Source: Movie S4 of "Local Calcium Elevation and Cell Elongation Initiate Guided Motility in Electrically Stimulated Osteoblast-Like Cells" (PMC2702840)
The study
The authors apply direct current electric fields to two bone-forming cell types in culture, rat calvarial osteoblasts and the human osteosarcoma line SaOS-2, and follow cell shape, migration and intracellular calcium.

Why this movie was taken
It is the calcium recording of SaOS-2 cells; a companion movie shows calvarial cells. The cells are loaded with Fura-2 AM, a calcium-sensitive dye, and shown in false colour. No colour scale is given; presumably colours further from dark blue mean a higher calcium signal. Scattered coloured speckles between cells are probably background noise. Cells are in a channel slide on an inverted microscope, in buffered salt solution at 37°C. The matching experiments in the text used a strong field of 14 V/cm with calcium in the medium, switched on about 30 s after recording began. Single panel; no printed clock, scale bar or electrode labels, so the anode and cathode sides and the frame interval are not known from the frames.

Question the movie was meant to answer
Does calcium inside the cells change when the field is applied, and if so, when and where in each cell?

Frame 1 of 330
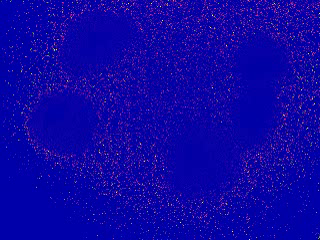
These SaOS-2 osteosarcoma cells appear to be holding calcium low and even throughout the cytoplasm, the resting state expected before the field comes on. Four or five cells show as smooth patches with a uniformly low Fura-2 signal, two of them apparently touching, and no cell has a raised edge, hot spot or internal gradient. The speckle between them is probably ratio noise where there is almost no dye, so it should not be read as calcium. Without a colour scale, "low" is only relative.

In cells generally, pumps in the plasma membrane and endoplasmic reticulum keep free cytosolic calcium near 100 nM, against roughly millimolar calcium outside. Even a brief opening of membrane channels, or release from the reticulum through IP3 receptors, can therefore raise it sharply. Fura-2 binds this free calcium and reports the change.

The field will test that balance. A direct current field hyperpolarises the membrane facing the anode and depolarises the side facing the cathode; at 14 V/cm, a cell 20 µm across would see about 28 mV end to end outside it. Voltage-gated entry might start on the cathodal side, while store release or stretch-activated channels could give other patterns. Where and when calcium first rises will help separate these.

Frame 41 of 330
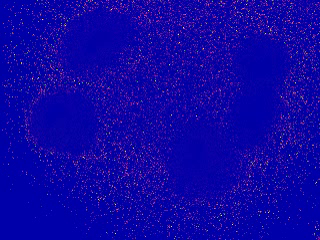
The SaOS-2 cells are still holding calcium at rest: over these 40 frames every cell keeps the same low, even Fura-2 signal, with no spike, wave or internal gradient, and their outlines stay put. Each image is held for about ten frames, so this rests on only a few separate exposures. The speckle between cells is rearranged at random from one exposure to the next while the cell interiors stay smooth, which supports reading it as noise.

The steadiness makes this a useful baseline. Some cultured cells fire spontaneous calcium transients, but none is visible here, although one that rose and fell between exposures would be missed. A later rise across several cells would therefore be harder to dismiss as chance activity. It also suggests that dye loading and illumination are not themselves disturbing calcium. Whether the field is on yet cannot be told from the frames. Most likely it is still off; if it is already on, the cells have not yet responded enough to leave the bottom of the colour scale, where small rises could go unseen.

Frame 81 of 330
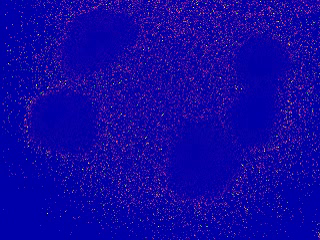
The SaOS-2 cells did not visibly change: a quarter of the way through the recording, each still holds a low, even Fura-2 signal, with no rise at any edge and nothing passing between the two touching cells. Calcium leak and pumping therefore appear to remain in balance, at least within what this colour scale can show.

The field is probably still off, but the frames cannot confirm it. If it is already on, the continued quiet would argue against a large, immediate calcium entry. In cells generally, an applied field shifts membrane voltage within microseconds and voltage-gated channels open within milliseconds, so a response lagging well behind switch-on would more likely involve a slower step, such as store release or gradual membrane stress.

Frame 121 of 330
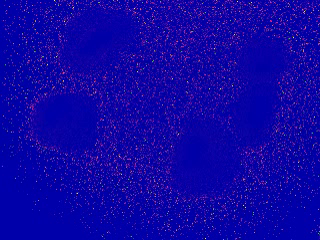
The SaOS-2 cells are still essentially at calcium rest more than a third of the way through the recording, with one possible exception. The pair's upper cell now reads slightly above its own baseline, first around its margin while its centre stays low. The step is only about three times its earlier exposure-to-exposure scatter, so one exposure does not make it an event. The other four keep a low Fura-2 signal with no lasting rise at any edge. The faintly smoother centre and grainier margin in several cells come and go between exposures, and probably reflect more dye in the thick cell body than in the thin rim, so they are not evidence of a calcium gradient.

If the candidate is real, entry or store release is just beginning to outpace the pumps in the most sensitive cell. A small rise confined to the thin margin is hard to judge, because that is where the ratio is noisiest. A convincing response would have to persist and reach the cell body, and a field-directed one should favour the same side in several cells, since they all share the field direction.

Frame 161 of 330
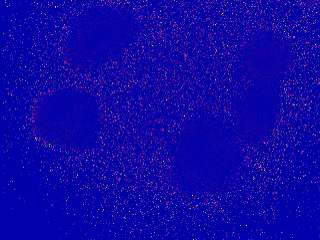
Calcium is beginning to rise in the touching pair of SaOS-2 cells, at a level close to the bottom of the colour scale. The upper cell has lifted through its whole body over four successive exposures, from a resting display reading of about 3 to 14, and the lower cell has followed to about 9, most at the end away from its partner. The left-hand, uppermost and lone lower cells remain at or barely above rest. The speckle along the rim of the left-hand cell has no counterpart on the same side of its neighbours, so it does not meet the test for a response facing one electrode.

This is a slow creep, not a spike. Modest entry that slightly exceeds pumping would do it, with or without store release; gradual membrane leak or a drift in the dye ratio could look similar, although a general optical drift should have lifted all the cells together. The lower cell's rise is strongest far from the contact, which argues against calcium simply spilling across from the partner.

All the cells have also begun to shift together, by almost a tenth of a cell diameter since about frame 121, while keeping their size. Something therefore changed in the dish or on the stage at nearly the moment the first rise appeared, perhaps the field coming on.

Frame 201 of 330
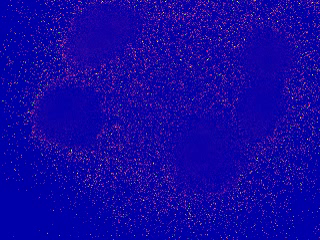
Calcium is creeping up across the whole group of SaOS-2 cells, with no spike or wave. The pair's upper cell, the first to lift, has levelled off at a modest plateau, its lower partner has nearly caught up, and the lone lower cell has roughly doubled its resting display reading. The left-hand cell is only just above rest, with its low centre still visible. The uppermost cell has now overtaken the others: its darker centre has faded and its reading has climbed in two exposures from about 12 to 24, against 7 at rest, so this is a real event and it is accelerating.

The slow phase fits a small imbalance between entry and pumping. The steepening in the uppermost cell suggests that a second process is joining in, such as calcium-induced release from stores or more channels opening; the movie does not report which. Because every cell drifts upward a little, some of the common creep could be dye bleaching or the cells shifting in the light, but the different starting times and rates do not fit an optical effect alone. Cells starting at different times are plausible, since store content and channel numbers probably vary between them.

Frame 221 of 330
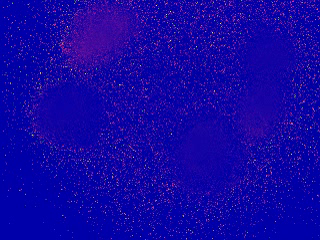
Calcium is now rising steeply in the uppermost SaOS-2 cell, bearing out the earlier lift. Its Fura-2 signal climbs somewhat more strongly in the part nearest the left-hand cell, and then through the whole body: its display reading more than doubles over two exposures, from about 24 to 62. The lower cell of the touching pair is also speeding up, at the end away from its partner, while that partner stays on its modest plateau. The lone lower and left-hand cells keep creeping up slowly, to about three times their resting readings, and have not accelerated.

Both steep rises favour their lower parts, as a shared field could produce, but two cells are few and the electrodes are unmarked. Local entry that diffuses inward, or is amplified by store release, would fit; voltage-gated entry is plausible if that side faces the cathode. A slow creep followed by a steep phase looks more like a threshold being crossed, perhaps for store release, than a single channel-driven spike. The steep rise in the uppermost cell does not jump to the neighbouring left-hand cell, which argues weakly against a messenger spreading between them, and the staggered starts probably reflect differing channels or stores. The field is probably on, though its switch-on cannot be seen.

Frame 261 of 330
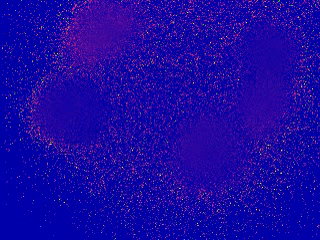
The calcium response now involves all five SaOS-2 cells, each on its own schedule. In the lower cell of the touching pair, the rise that began at its far end jumped to fill the whole cell body within an exposure or two, as expected if local entry diffuses inward or triggers store release, and has since eased slightly. The lone lower cell has climbed to a modest, even Fura-2 signal. The uppermost cell stays raised but stopped climbing soon after its steep rise, so pumps and uptake are probably matching the inflow.

The left-hand cell is also climbing slowly, more on its side away from the pair. This only weakly supports a shared field direction: the two cells on the left are higher on their left, but the pair is higher toward its lower end and the lone cell is nearly even, and thin margins are noisy.

The pair's upper cell has left its plateau and is rising again, gradually, after its partner's jump. Slow leakage through gap junctions could do this, and so could its own continuing entry. Because it did not jump together with its partner, strong coupling looks unlikely. The sustained signals fit continuing entry better than one brief store release.

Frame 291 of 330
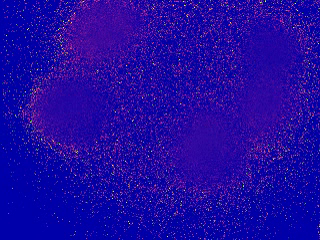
Calcium is rising further in the left-hand SaOS-2 cell, strongest on its outer side, away from the pair. Its slow climb now covers the whole cell body, but the side facing the pair stays lowest, so the earlier faint edge signal has become a persistent gradient. Calcium normally evens out across a cell within seconds to tens of seconds, so a lasting slope would suggest continued entry on that side, with buffers and pumps removing calcium as it moves inward. Thin, dim margins could exaggerate the slope: it has stayed roughly proportional to the cell's overall rise, as such an artefact would.

The lone lower cell has climbed further and stays even. The raised lower partner of the pair dipped and has recovered to its earlier level, and the uppermost cell stays on its plateau, so removal there probably now matches supply. The pair's upper cell has climbed gradually to a modest, even rise of its own, about two-thirds of its partner's. Slow exchange through gap junctions and separate entry would look the same. No cell has returned to rest, so the stimulus, probably the field, still seems to be acting.

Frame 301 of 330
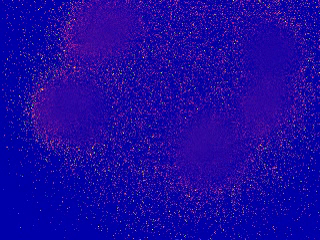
Calcium is climbing further in the left-hand SaOS-2 cell, most on its outer side. In this new exposure the Fura-2 signal has strengthened there and in the cell's middle, while the side facing the pair has gained least and remains lowest. Supply on the outer side may now exceed local buffering and pumping. Voltage-gated entry would fit if that side faces the cathode, but stretch-activated entry or local store release could also produce it, and a thin outer margin could steepen the apparent slope.

The uppermost cell, the first to rise steeply, has eased slightly, by about a tenth, so removal there is probably beginning to outpace supply as channels inactivate or pumps speed up. The two cells are thus at opposite phases under what is presumably the same field, pointing to differences in cell sensitivity. The lone lower cell and the pair's lower cell nearly hold their rises. The pair's upper cell also stays modestly raised, no longer climbing, and still below its partner, so the two have not equalised and strong gap-junction coupling remains unlikely.

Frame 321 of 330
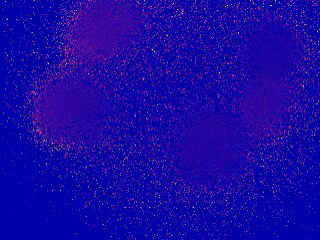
Calcium is now falling in the lone lower SaOS-2 cell and the pair's upper cell, while the left-hand cell reaches its highest level. In the left-hand cell, the rise has taken in the whole body but has not evened out: the outer side remains higher than the side facing the pair by as much as before. After one more step up, the cell is at or just past its peak. A slope that survives this long fits continued entry on the outer side, unless the thin margin exaggerates it.

The lone lower cell's Fura-2 signal falls in two successive steps across its whole body, so that almost a third of its rise is gone. The pair's upper cell has lost about a quarter of its smaller rise over the same period. Pumps and store reuptake probably now outpace supply in both. If the field is still on, this suggests that channels are inactivating or stores running down. A switch-off cannot be excluded, but it should then have lowered every cell. The uppermost cell stays raised, so its easing has not continued, and the pair's lower cell holds its level while its partner declines. Recovery, like onset, appears to be set cell by cell.

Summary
SaOS-2 cells hold cytosolic calcium low by pumping it out and storing it; Fura-2 reports when entry or release exceeds that removal. All five cells rested through about frame 120. The pair's upper cell then lifted first, from about frame 131, its partner from 151, and the other three from about 171 to 191: a slow, low creep. Steep rises followed in the uppermost cell (frames 201–231) and in the pair's lower cell, from its far end (211–231). The lone lower, left-hand and pair's upper cells only climbed gradually. The left-hand cell kept a gradient, higher on its outer side, to the end. By 321 the lone lower cell had lost almost a third of its rise and the pair's upper cell about a quarter, while the others stayed near their peaks. A slow imbalance of entry over pumping, amplified by store release in some cells, would fit, but the movie does not identify the source.

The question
Partly. Calcium rises in all five cells: frames 1–120 show rest, 131–191 a slow creep, 201–231 the steep rises, and later frames plateaus and two partial recoveries. Where it starts is less clear. The two cells on the left are higher on their left, the pair toward its lower end, and the lone cell is nearly even, so one shared field-facing side is not established; noisy margins add doubt. The companion movie, described as showing calcium rising first on the anode-facing side of calvarial cells, starts from the upper side of the view. If the electrodes were arranged alike, the lower ends favoured here would face the cathode, but neither calcium movie marks them. The movie cannot show that the field caused the rises or the delay after switch-on, because switch-on and frame interval are unmarked. Each image is held for about ten frames, so there are only some 34 exposures. The quiet baseline makes chance less likely, but there is no unstimulated control.

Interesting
First, cells under presumably the same field differ in timing and shape of response: the earliest cell stayed modest, while a later one rose steeply and highest. Channel number, store content or cell cycle stage could set this. I am fairly sure of the difference, not its cause. In human osteoblasts, opening store-operated channels nearly arrested migration in a field, whereas blocking L- or T-type channels changed its speed little (PMC6920109), so both routes deserve testing here. Repeated stimulation of the same cells, with channel blockers or store depletion by thapsigargin, would do it.

Second, the pair's touching cells rise and fall differently, and the lower cell's jump was not shared by its partner. That suggests weak gap-junction coupling, although slow exchange remains possible. Contact itself is uncertain, so my confidence is low to moderate. Dye transfer, or uncaging calcium or IP3 in one cell, would test coupling.

Third, all the cells shift the same way, by about a quarter of a cell diameter, from about frame 121 to the end, starting just as the first calcium rise appears. The left-hand cell's opposite edges move together without clear shrinkage, as in drift. The paper's other movies describe SaOS-2 cells contracting and shifting toward the cathode, and calvarial cells toward the anode, in such fields. Yet the calvarial calcium movie also moves the same way in the view from about its own calcium onset. Unless the polarity was reversed between them, that favours stage movement, flow or heating from the current, some of which could also open stretch-activated channels. I am confident of the shift, not its cause. Fixed beads, temperature logging, reversed polarity and flow-only controls would separate these.

